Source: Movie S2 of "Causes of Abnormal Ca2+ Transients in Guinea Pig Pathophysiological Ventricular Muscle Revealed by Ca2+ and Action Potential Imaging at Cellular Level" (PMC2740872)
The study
The authors image calcium and membrane potential one after the other, at cellular level, in papillary muscle bundles cut from guinea pig ventricles. To mimic sustained ventricular tachycardia, the muscle is field-stimulated at 2 Hz for 10 min or more in Krebs solution that is not flowing.

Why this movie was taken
It is the membrane potential recording from a muscle after that pacing, now stimulated at 1.67 Hz (every 600 ms). The muscle carries rhod-2 (calcium, not shown here) and di-4-ANEPPS (membrane potential). Each frame is a spinning-disk confocal ratio image of di-4-ANEPPS emission (525/620 nm) in false colour; the ratio rises on depolarisation. No colour key is visible; blue is presumably low and red high, and black is presumably pixels without a usable value. No contraction blocker was used, so the tissue can move. Single panel; typical field 0.16 × 0.32 mm. Typical frame interval is 8.7 or 17 ms; which applies here is not stated. No clock or scale bar.

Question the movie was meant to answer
How does the membrane potential signal behave over time and across the field during 1.67 Hz stimulation?

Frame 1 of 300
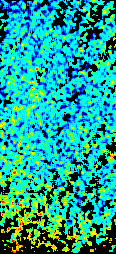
Ventricular myocytes in this papillary muscle are joined end to end and side to side by gap junctions, so an action potential started by the field stimulus normally spreads through all of them almost together. In each cell, sodium current drives the upstroke, L-type calcium current holds the plateau and triggers calcium release from the sarcoplasmic reticulum, and potassium currents repolarise the membrane, typically within 150–250 ms in guinea pig. A 600 ms cycle should therefore leave a long rest between beats. Di-4-ANEPPS sits in the surface and T-tubule membranes, and its ratio rises with depolarisation. The experiment asks whether, after sustained rapid pacing without perfusion, which probably strains oxygen supply and ion balance, the cells still fire with every stimulus, in unison, and with the same action potential each time.

Most of the muscle now has an intermediate ratio. Without a calibrated scale, one frame cannot say whether the cells are resting or still finishing an action potential. One end of the field reads higher, but its usable pixels are sparse, so weak or uneven dye signal could explain this as well as local depolarisation. The fine speckle is probably noise rather than voltage differences between neighbouring points, because a coupled myocyte is nearly isopotential over a few micrometres.

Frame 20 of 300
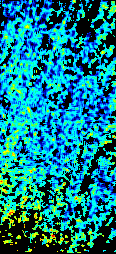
The myocytes finish repolarising together and then rest, held near resting potential mainly by inward-rectifier potassium current. The di-4-ANEPPS ratio falls steeply across the whole field from the first frame and levels off by about frame 4. The fall is some ten times the flicker that follows, so it is unlikely to be noise. It is best read as the tail of an action potential that began before the movie, although an illumination effect at onset cannot be wholly excluded.

From frame 4 to frame 20 the ratio stays flat, with no tissue-wide rise. Nineteen frame intervals since the start, about 165 or 325 ms at the two typical rates, are less than one 600 ms cycle, so this quiet is what a normal diastole would look like and does not yet show a missed beat.

The muscle drifts slightly sideways during this rest, probably relaxing from the earlier beat. The sparse end stays relatively high throughout, which argues against a passing action potential there and favours uneven dye signal, though steady local depolarisation remains possible.

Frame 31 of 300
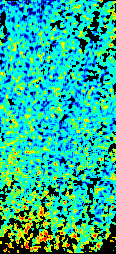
The myocytes fire an action potential, probably in response to a field stimulus. The di-4-ANEPPS ratio is still at its resting level in frame 25, partly raised in frame 26 and high across the whole field by frames 27–28. A rise within two or three frame intervals fits a sodium-current upstroke. No wavefront is resolved, as expected: at typical ventricular conduction speeds, excitation would cross 0.32 mm in about a millisecond, and field stimulation can excite many cells directly.

The cells remain depolarised through frame 31, presumably supported by L-type calcium current, but they do not hold a flat plateau. The ratio peaks at frame 28 and by frame 31 has lost more than a quarter of its rise, most clearly at the end opposite the sparse one. Early repolarisation is the likelier main cause, because the muscle has only begun to move, by roughly 10 µm, as contraction starts.

The sparse end rises too, so its cells respond despite their higher baseline. Many black pixels fill in during the rise, so some probably lay below the display range rather than lacking usable signal.

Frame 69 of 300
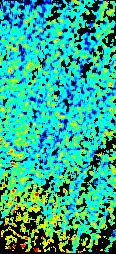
The myocytes repolarise, contract strongly, rest and fire again together. The di-4-ANEPPS ratio is halfway down by about frame 34–35 and at its pre-beat level by frame 37. It then sinks below that level until about frame 50 and creeps back before the next beat. The muscle slides along its fibres over the same time, by about 60–70 µm at its furthest near frame 48, and is still returning when the next upstroke comes. The low ratio therefore probably reflects different tissue lying in the imaged plane and not hyperpolarisation. The oblique dark gaps travel with this motion, so many are real features of the muscle.

The second upstroke crosses halfway near frame 62, about 36 frames after the first. One beat per 600 ms stimulus gives about 16.7 ms per frame. The first action potential thus reached half-repolarisation after about 140 ms, and the fall in the opening frames fits the tail of an earlier beat.

At frame 69, seven frames into the second beat, the ratio is still high. The first beat had already fallen further at the same delay, so the two action potentials may differ in shape.

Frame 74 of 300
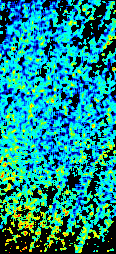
The myocytes repolarise together, later in this beat than in the first. The di-4-ANEPPS ratio keeps a rounded plateau to frame 71, then falls more steeply and crosses halfway near frame 73. That is about 11 frames, or 180 ms, after the upstroke, compared with about 8 frames, or 140 ms, in the first beat. The longer plateau means that inward current, probably L-type calcium current or sodium–calcium exchange, held off the potassium currents for longer.

Contraction differs as well. The muscle is now moving only slightly, sideways, after nearly completing its return from the large movement of the first beat. A weaker contraction suggests that less calcium was released, which would leave L-type channels less inactivated and could prolong the plateau, but two beats do not establish a pattern.

The sparse end loses many of its highest values too, supporting shared repolarisation there, and no repolarisation front stands out above the noise. Some of the ratio is still intermediate at frame 74, so repolarisation is incomplete.

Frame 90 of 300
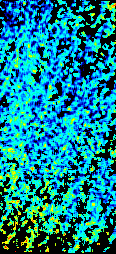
The myocytes complete the last third or so of repolarisation by frames 75–76, then rest together in diastole, probably held near resting potential by inward-rectifier potassium current while sodium channels recover. The second action potential was therefore over about 220–230 ms after its upstroke. From frame 76 the di-4-ANEPPS ratio is flat. It does not sink below its earlier resting level as it did after the first beat.

The missing dip goes with a weak contraction. The muscle moves sideways by only about 10–15 µm, furthest near frame 78, and eases back by frame 90, whereas the first beat moved it 60–70 µm along its fibres. The cells thus fired fully but contracted little, which suggests a small calcium release.

No cell group fires out of step, so this interval gives no sign of an afterdepolarisation or ectopic beat, though noise could hide a small one. The next stimulus is due around frame 98. The sparse end keeps its higher ratio through this rest, again favouring uneven dye signal over an active potential.

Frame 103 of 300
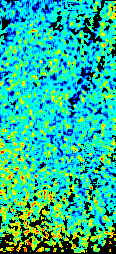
The myocytes fire a third action potential together, when the next stimulus was expected. The di-4-ANEPPS ratio is still at rest in frame 97 and raised across the whole field, sparse end included, by frame 99, so sodium channels had evidently recovered enough for another fast, shared upstroke.

This upstroke comes about 72 frames after the first. Two 600 ms cycles in that span give about 16.7 ms per frame, which strengthens the earlier timing and supports one beat per stimulus.

The cells remain depolarised in frame 103, but the ratio has already begun a steady decline and has lost about a fifth of its rise. This resembles the early sag of the first beat more than the rounded plateau of the second. The muscle is also starting to slide along its fibres, as it did in the first beat. A strong contraction with an early-sagging action potential may therefore be returning on every other beat. Dark gaps keep filling in, and contraction bringing other tissue into the imaged plane could explain part of that.

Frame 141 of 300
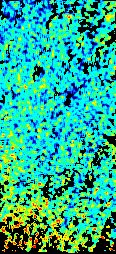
The myocytes complete their third action potential, contract strongly, rest and fire a fourth, so every stimulus due so far has produced a tissue-wide beat. The di-4-ANEPPS ratio is halfway down by about frame 106, roughly 140 ms after the upstroke. That matches the first beat and is about 40 ms earlier than in the second, so short and long action potentials now alternate.

The large contraction returns too. The muscle slides 60–70 µm along its fibres, furthest near frame 120, and the ratio again sinks below the level that followed the second beat and creeps back as the muscle relaxes. Strong contraction thus goes with the shorter action potential. One explanation is that a large calcium release inactivates L-type channels and ends the plateau sooner, but this movie does not report calcium.

The fourth upstroke crosses halfway near frame 134, sparse end included. By frame 141, about 120 ms later, the ratio has eased only slightly, as in the second beat, so the cells are probably still in late plateau.

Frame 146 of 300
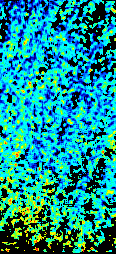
The myocytes repolarise together from their fourth action potential, probably as delayed-rectifier and then inward-rectifier potassium currents outweigh the fading inward current. The di-4-ANEPPS ratio eases through frame 143, then falls steeply over frames 144–146 as low values spread and more pixels drop out across the field. It crosses halfway near frame 144–145, about 180 ms after the upstroke, like the second beat and about 40 ms later than the first and third.

The sequence short, long, short, long is electrical alternans at a constant stimulus rate. It is spatially concordant, because the long beat is long throughout the field, and gap-junction current would help keep neighbouring cells on the same phase. The muscle again moves little and mainly sideways, so the long action potential once more goes with the weak contraction.

The sparse end loses many high values as well. Dropout at the opposite end need not mean earlier repolarisation there, since its lower baseline lies closer to the display floor.

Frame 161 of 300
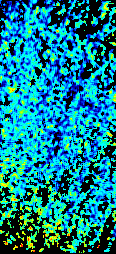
The myocytes finish repolarising from their fourth action potential by about frame 148 and rest together in diastole, probably clamped near resting potential by inward-rectifier potassium current. The di-4-ANEPPS ratio then stays flat through frame 161 with only frame-to-frame flicker. This long action potential was therefore over about 230–240 ms after its upstroke and still leaves more than half the cycle for recovery.

The flat rest again follows a weak contraction, as after the second beat, with no dip below the usual level. The muscle shifts sideways by only 10–15 µm and eases back, and the oblique dark gaps toward the sparse end shift with it. Those gaps are probably poorly stained spaces between muscle strands rather than places of different voltage, while their flickering edges fit noise.

No region rises on its own, so I see no afterdepolarisation or ectopic beat large enough to clear the noise. The next stimulus is not due until about frame 170, so the silence is not a missed beat.

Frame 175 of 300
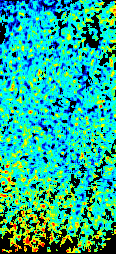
The myocytes fire a fifth action potential together, so each stimulus due so far has captured the whole field. The di-4-ANEPPS ratio is still at rest in frame 169 and up everywhere by frame 170, sparse end included, so sodium channels had again recovered in diastole.

This upstroke comes about 143.5 frames after the first. Four 600 ms cycles in that span give about 16.7 ms per frame, settling the interval at the typical 17 ms and supporting regular one-to-one firing.

The ratio is higher in frames 171–172 than in frame 170, most simply because frame 170 caught only part of the upstroke; a slower sodium-driven upstroke cannot be judged at this frame rate.

By frame 175, about 90 ms after the upstroke, the cells remain depolarised but the ratio has already lost about a fifth of its rise, the early sag seen in the first and third beats. The muscle is beginning to slide along its fibres and dark gaps change place with it, so the short, strongly contracting type of beat appears to be returning on schedule.

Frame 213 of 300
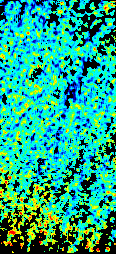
The myocytes finish their fifth action potential, contract strongly, rest and fire a sixth, so one-to-one capture continues. The di-4-ANEPPS ratio is halfway down near frame 178, about 140 ms after the upstroke, as in the first and third beats. This is again about 40 ms sooner than in the second and fourth, so the alternans persists in step with the stimulus.

The muscle slides about 60–70 µm along its fibres, furthest around frames 190–193, and the ratio again sinks below the level seen after the weak beats. From about frame 193 the muscle returns, the ratio creeps up and more pixels drop out. This slow rise follows the relaxation, so it is more likely movement than a diastolic depolarisation.

The sixth upstroke crosses halfway near frame 206, sparse end included. At frame 213, about 120 ms later, the ratio has eased only a little, as in the second and fourth beats at this delay. The cells are probably still in late plateau.

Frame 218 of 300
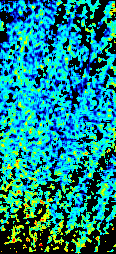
The myocytes repolarise together from their sixth action potential, probably because delayed-rectifier and then inward-rectifier potassium currents now exceed the waning inward current. The di-4-ANEPPS ratio eases through frame 215, then falls more steeply over frames 216–218 as low values spread and pixels drop out along the field. It crosses halfway near frame 216, about 175–180 ms after the upstroke, the same as in the second and fourth beats and about 40 ms later than in the odd-numbered ones. Six beats thus alternate short and long without a slip.

The sparse end loses many of its highest values in the same frames, and no region clearly lags. Gap-junction current would help keep neighbours in step, since a cell still depolarised is pulled down by those already repolarising. The oblique dark gaps there shift with the small sideways movement that goes with this weakly contracting type of beat. A further small fall cannot yet be excluded.

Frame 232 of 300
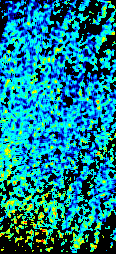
The myocytes complete the last small part of their sixth repolarisation and then rest together, with inward-rectifier potassium current presumably clamping them near resting potential while sodium channels recover. The di-4-ANEPPS ratio slips slightly by about frame 221, then only flickers through frame 232. At about 17 ms per frame, that action potential was over within roughly 230–250 ms of its upstroke, in line with the other even-numbered, longer beats. As after those beats, contraction is weak and the ratio shows no dip below its usual resting level.

No group of cells rises and stays up, so there is no sign of an afterdepolarisation or ectopic beat large enough to clear the noise. The next stimulus is due around frames 241–242, so this silence is normal diastole.

Near the sparse end, an oblique strand keeps a lower ratio than its surroundings throughout this rest. Because coupled neighbours should share nearly the same resting potential, the strand probably reflects local differences in dye signal or background, not more negative cells.

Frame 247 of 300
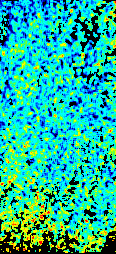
The myocytes rest on, then fire a seventh action potential together, so every stimulus due in the movie has captured the whole field. The di-4-ANEPPS ratio stays low through frame 240 and is raised everywhere by frame 242, sparse end included, as expected if sodium channels had recovered. This upstroke comes about 215 frames after the first, and six 600 ms cycles in that span again give about 16.7 ms per frame, so the rhythm holds.

The ratio peaks at frame 243, so frame 242 probably caught only part of the upstroke. It then declines without a flat plateau. By frame 247, about 90 ms in, it has lost nearly a third of its rise, most evidently opposite the sparse end. This early sag is the mark of the odd-numbered, short beats, and the muscle is again starting to slide along its fibres.

The oblique low-ratio strand persists through diastole, then rises and largely loses its contrast by frame 245. Its cells probably fire too, although movement could also blur it.

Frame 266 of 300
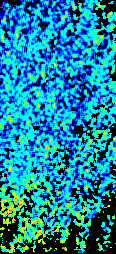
The myocytes repolarise together from their seventh action potential and contract strongly before resting. The di-4-ANEPPS ratio is halfway down near frame 250 and close to rest by frame 253. Half-repolarisation comes about 140 ms after the upstroke, the same as in the first, third and fifth beats and about 40 ms sooner than in the even-numbered ones. The alternation has thus lasted seven beats. No region fires early, and the next stimulus is not due until about frame 278.

The muscle slides along its fibres by roughly 60–70 µm, furthest around frames 260–264. The ratio meanwhile settles below the level seen after the weak beats. Because this low level comes with the displacement, it probably reflects other tissue entering the imaged plane more than a change in resting potential.

Near the sparse end, oblique dark gaps open while the muscle is displaced, including where tissue read high in frame 247. They suit dye-poor clefts between muscle strands carried into view by the contraction, though some membrane there may also fall below the display floor.

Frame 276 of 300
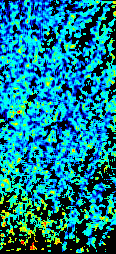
The muscle relaxes from its strong seventh contraction while the myocytes remain electrically at rest in late diastole. The tissue slides back along its fibres by roughly 40 µm in this interval, and as it returns the di-4-ANEPPS ratio creeps up by about a fifth of an action potential's height. The rise is gradual and follows the movement, so it probably reflects tissue re-entering the imaged plane. A slow diastolic depolarisation cannot be wholly excluded, but nothing fires from it. The eighth upstroke is due around frame 278, so its absence here is not yet a missed beat.

More pixels drop out along one flank of the muscle from about frame 273, while a large dark gap near the sparse end partly fills. Both changes fit the same sliding, which carries a dye-poor cleft out of view at one place and brings weakly stained tissue in at another. No cell group fires early, which gives no sign of an ectopic beat or of a delayed afterdepolarisation large enough to clear the noise.

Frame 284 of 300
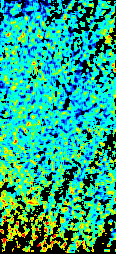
The myocytes fire an eighth action potential together, again by a fast, presumably sodium-driven upstroke, so every stimulus due has been captured. The di-4-ANEPPS ratio is still at rest in frame 277 and raised across the whole field, sparse end included, by frame 279. The upstroke comes about 251 frames after the first, so seven 600 ms cycles give 16.7 ms per frame, with no detectable drift in rhythm.

The muscle has almost completed its return from the seventh contraction when the cells fire, so each weak beat begins just as the previous strong one ends. If calcium was released heavily one beat earlier, the sarcoplasmic reticulum may not yet be ready to release again. That is a guess, since calcium is not shown.

At frame 284, about 105 ms in, the cells are probably in the plateau. The ratio has eased slightly since frame 281, but it has kept nearly nine-tenths of its height above rest, more than the seventh beat had at the same delay. Low values gather at the margin opposite the sparse end, where the baseline is lowest.

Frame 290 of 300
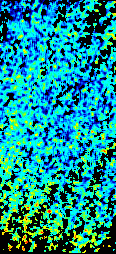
The myocytes repolarise together from their eighth action potential, presumably as delayed-rectifier and then inward-rectifier potassium currents overtake the waning inward current. The di-4-ANEPPS ratio holds nearly level through frame 286, then falls increasingly steeply to frame 290 as low values spread and the sparse end loses many of its highest values. Because the level held that long, the slight slip by frame 284 was probably plateau sag, not the main repolarisation.

Half-repolarisation falls near frame 288, about 180 ms after the upstroke. This matches the second, fourth and sixth beats and is about 40 ms later than in the odd-numbered ones, so the long half of the alternans appears a fourth time. No region clearly leads or lags, though noise could hide small differences. The muscle moves only slightly and sideways, as in the other long beats, and the dark gaps near the sparse end shift with it while flickering at their edges. A further small fall remains possible.

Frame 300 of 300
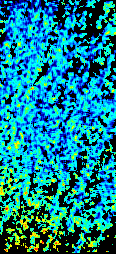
The myocytes finish their eighth repolarisation and rest together, presumably clamped again by inward-rectifier potassium current. The di-4-ANEPPS ratio reaches its resting level by about frame 292, roughly 240 ms after the upstroke, then only flickers through frame 300. No cell group fires on its own, and the next stimulus is not due until about frames 313–314, so the movie ends in normal diastole.

Across eight beats, the membrane follows 1.67 Hz one-to-one and in unison, but not uniformly in time. Short and long action potentials alternate, reaching half-repolarisation after about 140 and 180 ms, and the short ones go with strong contractions of 60–70 µm and the long ones with movements of only 10–15 µm. This is spatially concordant electrical and mechanical alternans. Excitability and coupling survive the pacing, while excitation–contraction coupling alternates, most simply because calcium release does. In other hearts, a large release can shorten the action potential by inactivating L-type channels, whereas calcium extrusion by sodium–calcium exchange lengthens it (PMC6933003). The first effect would fit the pairing seen here.

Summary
Ventricular myocytes coupled by gap junctions share one electrical cycle: presumably sodium current depolarises them, L-type calcium current holds the plateau, and potassium currents restore rest. Here the di-4-ANEPPS ratio rises across the whole field eight times, crossing halfway near frames 26, 62, 98, 134, 170, 206, 242 and 278. If each 600 ms stimulus triggers one beat, a frame lasts 16.7 ms, the movie about 5 s, and the upstrokes fall near 0.4, 1.0, 1.6, 2.2, 2.8, 3.4, 4.0 and 4.6 s. Each rise takes no more than two or three frames.

The beats alternate. Odd-numbered action potentials sag early and reach half-repolarisation after about 140 ms; even-numbered ones keep a rounded plateau and reach it after about 180 ms. Contraction alternates with them: after each odd beat the muscle slides 60–70 µm along its fibres, assuming the typical field size, and after each even beat it moves only 10–15 µm, mainly sideways. No region fires early, drops a beat or clearly lags. The movie opens in the tail of an earlier beat and ends at rest.

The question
During 1.67 Hz stimulation, membrane potential is regular in rhythm and uniform in space, but its duration alternates from beat to beat. This is spatially concordant electrical alternans, short with strong contraction and long with weak. Frames 31–37 and 103–109 show the early fall of short beats, and frames 69–76 and 141–148 the later fall of long ones. Frames 48 and 120 show the muscle displaced by strong contraction; frames 90 and 300 show undisturbed diastole.

The movement also alters the ratio, which sinks after strong beats and creeps back as the muscle relaxes. The difference of about 40 ms at half-repolarisation remains after allowing for this movement and when the same tissue is followed, but out-of-plane motion could still change its size. The difference near the end of repolarisation is smaller, about 20 ms. One-to-one capture rests on the typical 17 ms interval, since no stimulus marker is shown. Conduction delays across 0.32 mm and small single-cell differences would be missed, and the ratio is uncalibrated.

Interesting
First, calcium release probably drives the pattern. In the companion calcium recording (Movie S1), apparently of the same field, large transients follow only every other stimulus and pair with the same large movement. The membrane fires every time, so the alternation lies downstream of excitation. Calcium-induced inactivation of L-type current can shorten the action potential, while sodium–calcium exchange lengthens it (PMC6933003); short beats with strong contraction would fit the first. I am confident of the alternation, less so of this cause. Simultaneous voltage and calcium recording, ryanodine to remove release, and action-potential clamp would test it.

Second, the sparse end keeps a higher ratio through every diastole yet still rises with each beat. The same end is dim in the calcium recording. Poor staining or tissue lying out of the imaged plane is likelier than partial depolarisation, with moderate confidence. High-potassium calibration and raw two-channel intensities would separate them.

Third, oblique dark gaps travel with each contraction and return, so many are probably clefts or dye-poor strands, although voltage crossing the display floor and noise reshape their edges. A membrane or extracellular marker would show which are structural. Blebbistatin would remove the motion and show how much electrical alternans remains.

